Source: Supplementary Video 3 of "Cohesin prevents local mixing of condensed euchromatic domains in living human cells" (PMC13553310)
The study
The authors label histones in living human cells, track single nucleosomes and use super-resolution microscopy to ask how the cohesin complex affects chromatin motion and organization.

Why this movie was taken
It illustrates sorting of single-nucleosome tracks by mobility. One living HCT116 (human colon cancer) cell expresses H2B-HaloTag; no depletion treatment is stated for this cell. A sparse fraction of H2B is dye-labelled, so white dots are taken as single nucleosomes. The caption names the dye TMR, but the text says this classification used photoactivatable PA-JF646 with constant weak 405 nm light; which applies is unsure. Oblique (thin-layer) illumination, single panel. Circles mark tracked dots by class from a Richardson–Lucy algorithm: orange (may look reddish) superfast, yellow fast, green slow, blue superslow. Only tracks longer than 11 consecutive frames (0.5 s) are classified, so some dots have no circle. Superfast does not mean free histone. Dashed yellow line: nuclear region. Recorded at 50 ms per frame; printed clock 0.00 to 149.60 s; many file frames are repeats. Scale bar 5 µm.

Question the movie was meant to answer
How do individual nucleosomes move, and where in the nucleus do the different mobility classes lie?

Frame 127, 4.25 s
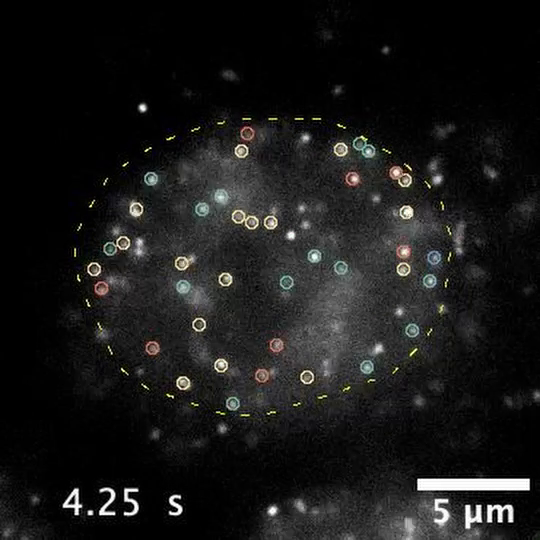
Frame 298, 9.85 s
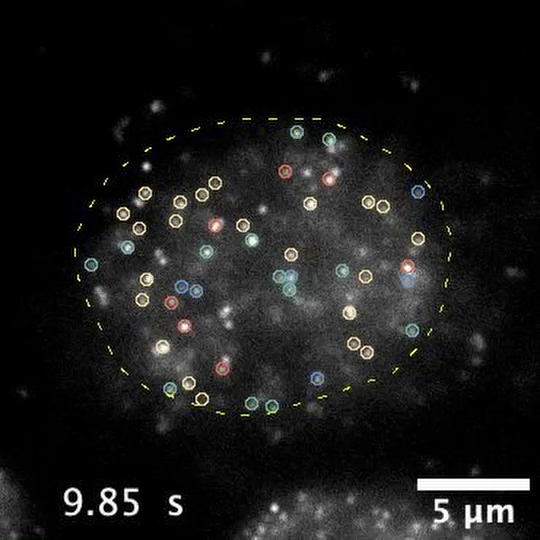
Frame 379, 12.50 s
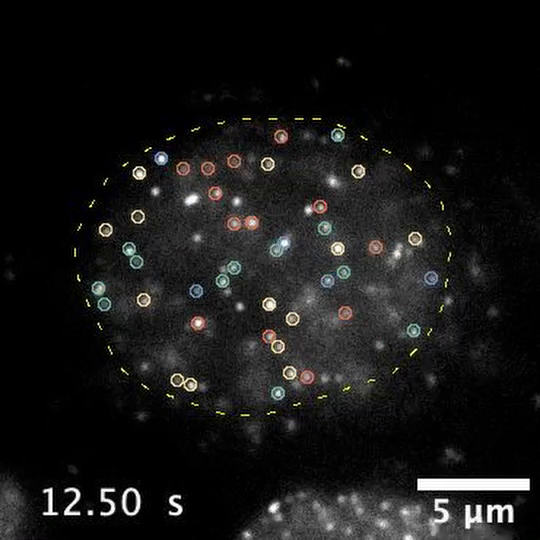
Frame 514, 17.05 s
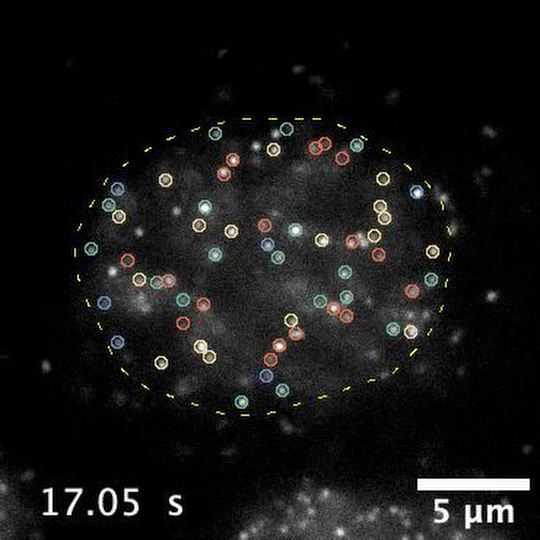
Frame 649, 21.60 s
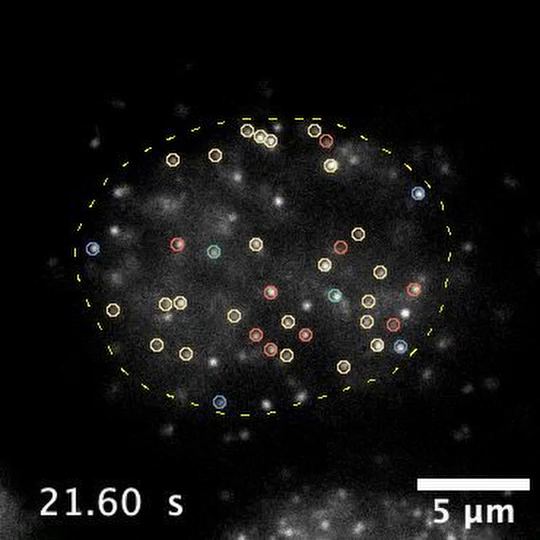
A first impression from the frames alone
Two lamina-free-looking restrained areas persist while labelled molecules are replaced. Slow and superslow nucleosomes keep reappearing in the same two interior areas. On the left they appear at about 9.85, 12.5, 38.4, 81.6, 111 and 124 s; on the right at about 36.5, 38.4, 94, 124, 128 and 132 s. Individual dyes last only seconds, so the restraint belongs to the place rather than to one molecule. The notes' tabulation gives a first-half versus second-half map correlation near 0.8, against about 0 for shuffled classes. Perinucleolar heterochromatin, chromocentre-like compaction, or lamina contact above or below the focal plane are inferences; no marker separates them. The background leaves these areas unexplained.

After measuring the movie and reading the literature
Lasting slow-chromatin zone deep inside the nucleus
In one living human cancer cell, a two-lobed zone in the middle of the nucleus keeps its DNA packaging moving about as little as near the nuclear edge for two and a half minutes, although the labelled molecules seen there keep changing.

What this zone is made of is untested: the cell carries no nucleolar, lamin or heterochromatin marker and was filmed at one focal height. That a restrained zone exists and lasts is seen, in one of one cell.

Nucleosomes near the envelope should move little, and do: 71% of tracks within half a micrometre of the outline are slow or superslow. Between 1.5 and 4 um inward the share is 12-21%, but it climbs to 55% in the deepest part. The first reader saw this second restrained place correctly.

Counting each track once, 266 of 412 tracks in a two-lobed, 21 um2 zone are restrained, against 200 of 1,126 elsewhere inside. Each lobe separately beats 2,000 shuffles, and no significant window lies outside the zone. Lobes mapped in one half of the recording stay restrained in the other (57-69% against about 20%), though the last 19 s are weakest. Allowing one track per neighbourhood per 10-30 s keeps the contrast, so successive molecules carry it. Matching brightness, background and width does not remove it.

Two corrections. The quoted map correlation of 0.8 mostly reflects the rim, since depth-preserving shuffles give 0.75; interior tracks alone give 0.86 against 0.00 +/- 0.15. And restraint equals that of the outer micrometre, not the outermost half micrometre, which is slower and richer in superslow tracks.

A slow core appears in two of two other live nuclei, one without RAD21. Those last five seconds, so persistence is untested there, and the lobed form is not shown to repeat.

I favour interior heterochromatin, possibly around nucleoli. In two of two fixed nuclei viewed, two H3.3-poor interior areas have DAPI-bright material in or beside them. Evidence against the nucleolar detail is real: the deepest gaps in track density are not ringed by slow tracks, and dips inside the zone are no deeper than chance. Both fixed nuclei also show a slit or line near the centre, so an envelope fold remains a serious rival.

Extended Data Fig. 4h plots the positions of all classes; I could not view it. The passages read discuss only where fast classes lie, and the authors told reviewers this analysis cannot assign heterochromatin. Slow peripheral chromatin is established. Hi-D found slow chromatin almost only at the rim. What remains new is an interior slow zone persisting through molecular replacement, in one cell.

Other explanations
1. Envelope contact: fold, invagination, or the section touching the upper or lower surface (about 32%). For: motion matches the outer micrometre; depth is only 2D; both fixed nuclei show a slit- or line-like DAPI feature near the centre, in Video 4 DAPI-bright between the H3.3-poor areas. Against: two lobes with a dip between rather than a disc, and a lower superslow share than the outer rim; neither excludes a fold. Not tested: focal height, lamin.
2. Better localisation lowering apparent motion (under 3%): direction right, but the contrast persists in every brightness bin.
3. A few long-lived or blinking molecules (under 2%): rejected by de-duplication.
4. Radial gradient or smoothing leak (under 1%): rejected by interior-only shuffle and scan.
5. Density-dependent tracking error (about 3%): zone density only modestly raised; not tested by simulation.

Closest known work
Nearest opened: PMC7168861 (Hi-D, by passage). Same: micrometre-scale mobility patches in living nuclei. Differs: its slow population is almost only at the rim and interior mobility is unrelated to compaction; here an interior zone is as slow as the outer micrometre.
PMC6504897 (Nagashima 2019, opened by passage): single-nucleosome heat maps and lower motion at the bottom nuclear surface; no persistent interior slow region in the passages read.
PMC5072619 (Shinkai 2016, opened by passage): lower MSD at periphery than interior; interior pooled.
PMC13553310 (source, opened): same movie and classes; positions plotted; no persistence test found.
PMC13060598 (H1, opened by keyword): no hit on nucleolar slow zones.
PMC9867699, PMC8933459 (abstracts only): nucleolus-associated repressive domains.
Leads not read: Ashwin 2019 (PMC6778247, not in the open collection), Minami 2025 and Nozaki 2017 (cited by papers above). Any may already show slow interior or perinucleolar chromatin.
Left as new: persistence of an interior slow zone through successive molecules, in one cell.

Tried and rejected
Whole-nucleus split-half 0.80 as proof: mostly the rim. Within-shell shuffles for the interior still gave 0.21 on average because deep shells are largely the zone; the real radial-corrected value was 0.71 (null max 0.56), but the peak deviation (0.31) did not beat the largest null (0.34). Replaced by interior-only tests. Equal zone and rim MSD from circle positions: withdrawn as rounding. Large density voids as nucleoli with slow rims: came out against. First mask of Video 2 nuclei took in cytoplasm; redone with hand-fitted ellipses. No cohesin comparison is made from one cell each.

